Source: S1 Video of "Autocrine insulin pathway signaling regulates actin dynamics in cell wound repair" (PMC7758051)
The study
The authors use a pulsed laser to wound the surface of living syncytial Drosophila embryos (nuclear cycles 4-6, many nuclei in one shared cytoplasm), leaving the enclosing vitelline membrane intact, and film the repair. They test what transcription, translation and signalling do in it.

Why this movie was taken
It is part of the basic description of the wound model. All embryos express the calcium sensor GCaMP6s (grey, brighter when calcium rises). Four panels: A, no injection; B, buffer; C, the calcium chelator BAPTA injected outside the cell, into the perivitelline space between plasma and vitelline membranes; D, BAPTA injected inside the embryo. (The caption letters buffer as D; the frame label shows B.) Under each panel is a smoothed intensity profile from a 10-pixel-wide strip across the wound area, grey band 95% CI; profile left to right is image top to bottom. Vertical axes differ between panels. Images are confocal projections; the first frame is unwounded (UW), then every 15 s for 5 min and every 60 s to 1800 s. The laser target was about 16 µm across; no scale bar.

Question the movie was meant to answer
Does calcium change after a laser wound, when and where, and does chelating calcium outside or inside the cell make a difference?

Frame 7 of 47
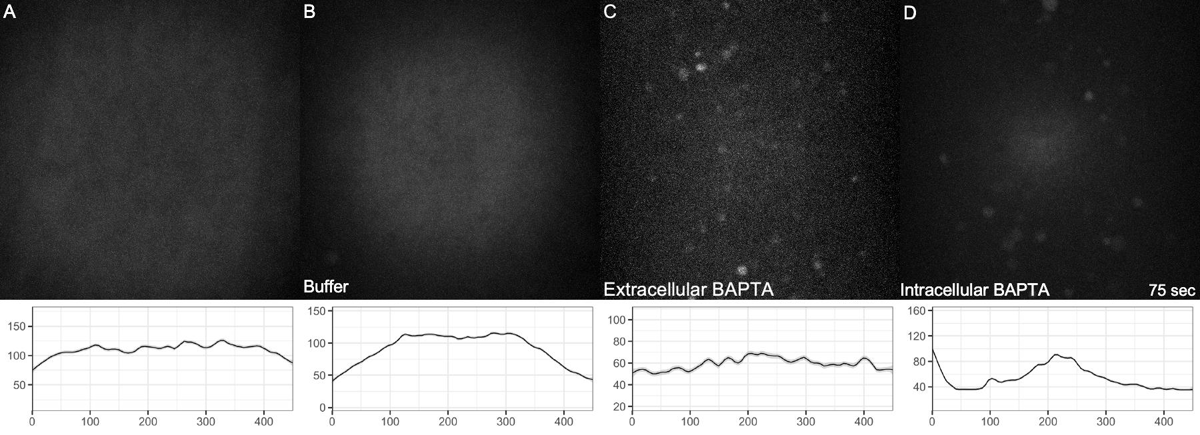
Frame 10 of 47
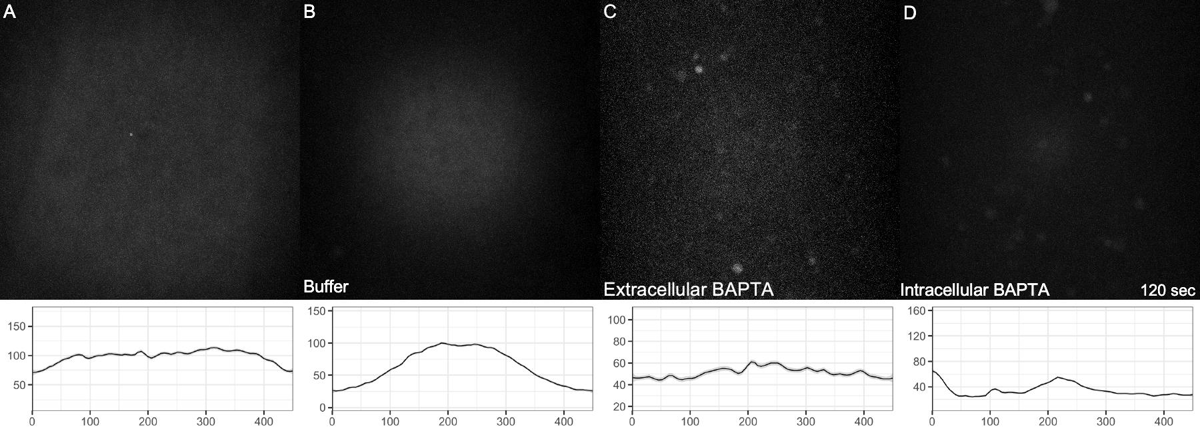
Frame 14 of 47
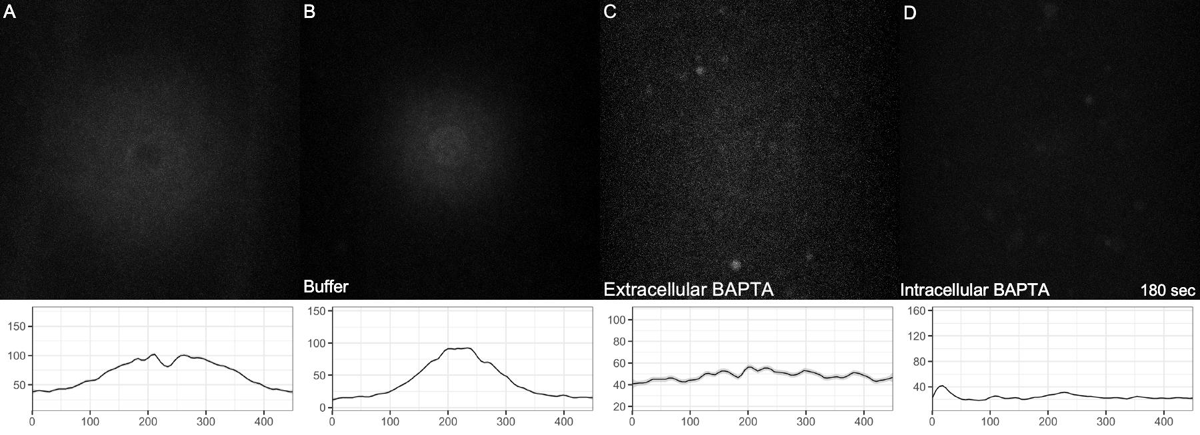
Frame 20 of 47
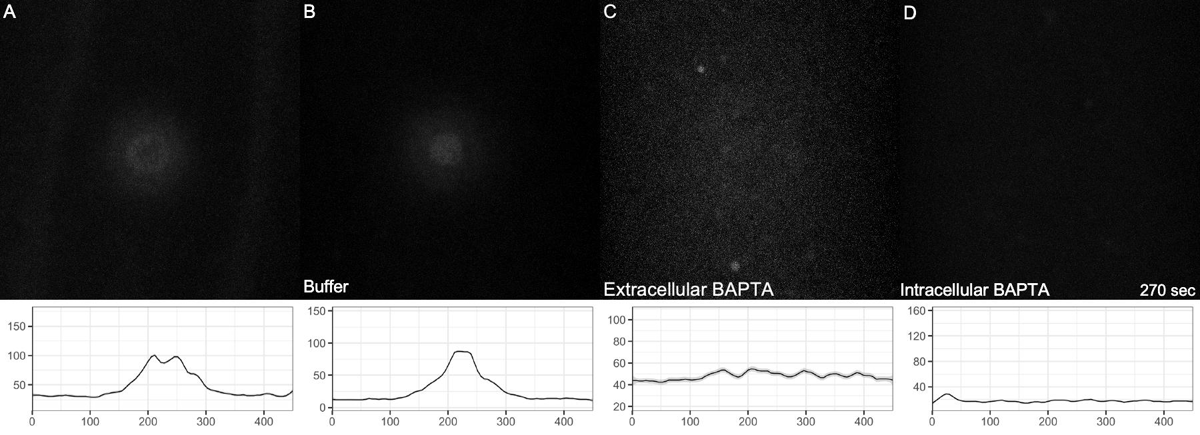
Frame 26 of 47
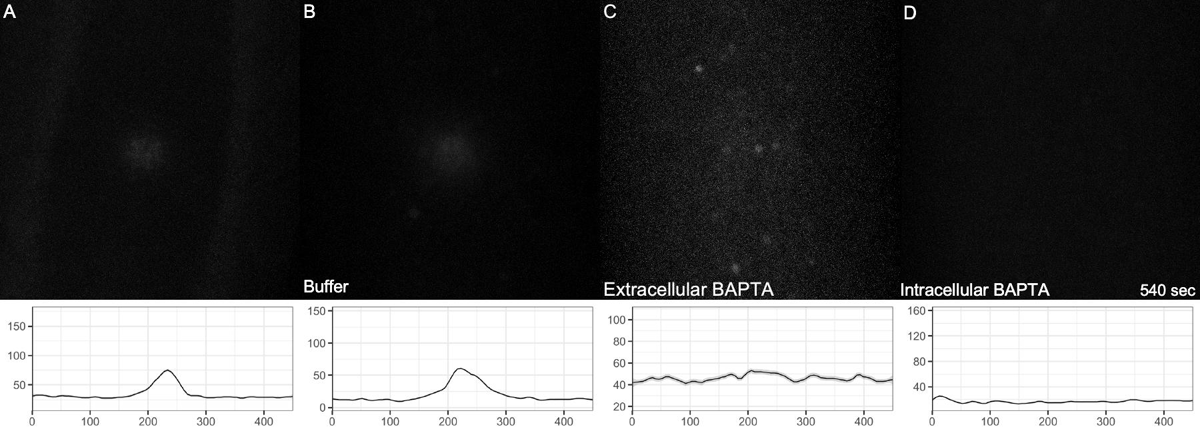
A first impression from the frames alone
The wound signal has two parts: a sharp-edged mottled disc that holds its brightness while the diffuse halo collapses. Seen: from about 180 s a disc with a crisp margin and dark mottles sits inside a smooth halo, and the profile shows shoulders where the two meet. The disc shrinks slowly to about 420 s while the halo shrinks faster, and peak intensity changes little to 270 s. Established: freely diffusing calcium gives smooth gradients, and a steady source with constant clearance should keep a steady halo shape. Inference: the disc may be a distinct compartment, such as a vesicle or membrane plug, a dense cortical patch, or material accumulating GCaMP6s, with dark mottles as excluded organelles. Part of the long-lasting calcium signal could then be sensor accumulation or trapped calcium rather than a continuing leak. The notes mention local build-up but do not use the sharp edge or mottles as evidence.

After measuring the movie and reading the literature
Late calcium glow keeps a bounded wound spot
In one buffer-injected fly embryo, the calcium sensor's glow after a laser wound shrinks to a bounded, speckled spot that fades more slowly than the glow around it; a second, uninjected embryo shows a ring that fills in later, and the spot is roughly the size of the closing actin patch seen in other embryos, but its cause is untested.

Limits first. There is one embryo per condition, no other movie carries the calcium sensor, and sensor and actin were never imaged together. The cause therefore cannot be established here.

What is seen. In the buffer embryo the calcium signal separates into a speckled, bounded disc and a smooth halo, in 11 of 11 frames from 180 to 420 s. The disc radius falls from about 6.3 to 4.7 um. Its core loses 4% by 270 s and 22% by 420 s, while the halo 30 px out loses 39% and 59%. Off-centre positions show no such step. The edge spans about 1.7-3.0 um, and the speckle is hardly stronger than in the halo once scaled to brightness, so neither proves a compartment. The uninjected embryo differs: a dark-centred ring that fills only at 360-420 s. So the filled disc at 180-300 s is 1 of 2 embryos; a bounded late structure is 2 of 2. Intracellular BAPTA leaves only a small spot to about 240 s; extracellular BAPTA cannot be judged.

What it may be. Two control actin movies give a ring-to-patch of about 7 um radius at 180 s and 4-5 um at 360-420 s, near the buffer disc. This makes the repair zone the best guess, at about even odds. Several measurements speak against a tight link: alpha-amanitin actin is 2-3 um larger at 180-240 s; the uninjected GCaMP structure is larger and fills later than control actin; the strong early actin ring has no GCaMP counterpart at 60-120 s; and the fading times agree only loosely.

The main rival is a weakening leak spread over the wound. A simple diffusion model gives most of the shoulder, though halo plus disc fits better, by only 1.4-fold at 300 s. Sensor saturation could also make the core look steady. Trapped calcium, calcium-dependent sensor binding and a surface bulge are untested.

In print. The source paper proposes microdomains and a plug, and its calcium figure shows only unwounded and 0 s. A later review from the same laboratory has GCaMP cross-sections during repair that could not be viewed. Local wound calcium, plugs and calmodulin accumulation are known elsewhere. What is left as new is modest: a measured late separation of spot and halo.

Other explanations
1. Shrinking leak over the wound disc, no compartment (about 30%). Test: diffusion from a uniform-flux disc with clearance and linear sensor gives SSE 57, 72, 38, 68, 28 at 180, 240, 270, 300, 360 s, against 19, 35, 11, 50, 5 for halo plus disc, which has one more parameter; at 300 s the gap is only 1.4-fold. It gives most of the shoulder. Source depth sat on its bound; the Hill 2.9 version ran to bounds and excludes nothing. So the first reader's argument that free calcium cannot make such a profile does not hold, and halo collapse only needs a weakening source.
2. Sensor accumulation (about 5% as the whole cause): no excess at 60-120 s (-5.2 to +1.1 in B; A darker). Calcium-dependent sensor binding is untested.
3. Calcium trapped in a vesicle or plug (about 10%): untested, no membrane marker.
4. Surface bulge or other projection effect (about 5%): untested, no XZ view after 0 s.
Sensor saturation, compatible with any of these: core 61 at 60 s and 49 at 180 s, so its steady brightness may partly be a sensor ceiling. Camera/display clipping is excluded (about 50 of 255).

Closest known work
PMC7758051 (source, opened) is nearest: same movie; reports the flash, proposes microdomains and a plug.
PMC9497110 (same laboratory review, text opened; its figures could not be viewed): Fig 1B caption is GCaMP cross-sections during repair, so a late local signal may already be pictured there; Fig 2 shows actin with membrane dye.
PMC7895973 (opened): MCF7 cells, GCaMP6s radial profiles and diffusion model, calcium near the damage site decaying over seconds; no two-part late signal in passages read.
PMC7226253 (opened): Dictyostelium; calmodulin, membrane and actin accumulate at the wound, GCaMP6s rises, spreads and decays.
PMC8509258 (opened): review of actin and membrane patches; no such calcium disc in passages read.
Davenport 2016 and Clark 2009 were seen only in reference lists, not opened.
Left as new: the measured separation of a bounded late spot from a collapsing halo in one syncytial embryo, with a ring variant in a second.

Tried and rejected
A check radial analysis locked onto the plot area and was discarded. A check returned nothing (rerun as). Hill 2.9 fits hit bounds and are not used. Two-component fits of A before 360 s describe a dark hole, so are not used as disc radii. Off-centre checks: clean in B, too noisy in C. Mottle as evidence for a special compartment: rejected, little different after brightness scaling. Puromycin and cycloheximide panels of S2 were viewed (broader, looser actin patches) but not measured. My earlier draft said actin was not prominent in panel D; actin was never imaged there, so that is withdrawn. Searches 11, 12, 17-19, 23, 24, 33, 38, 39 found no report of a sharp late GCaMP disc, within openly licensed papers only.

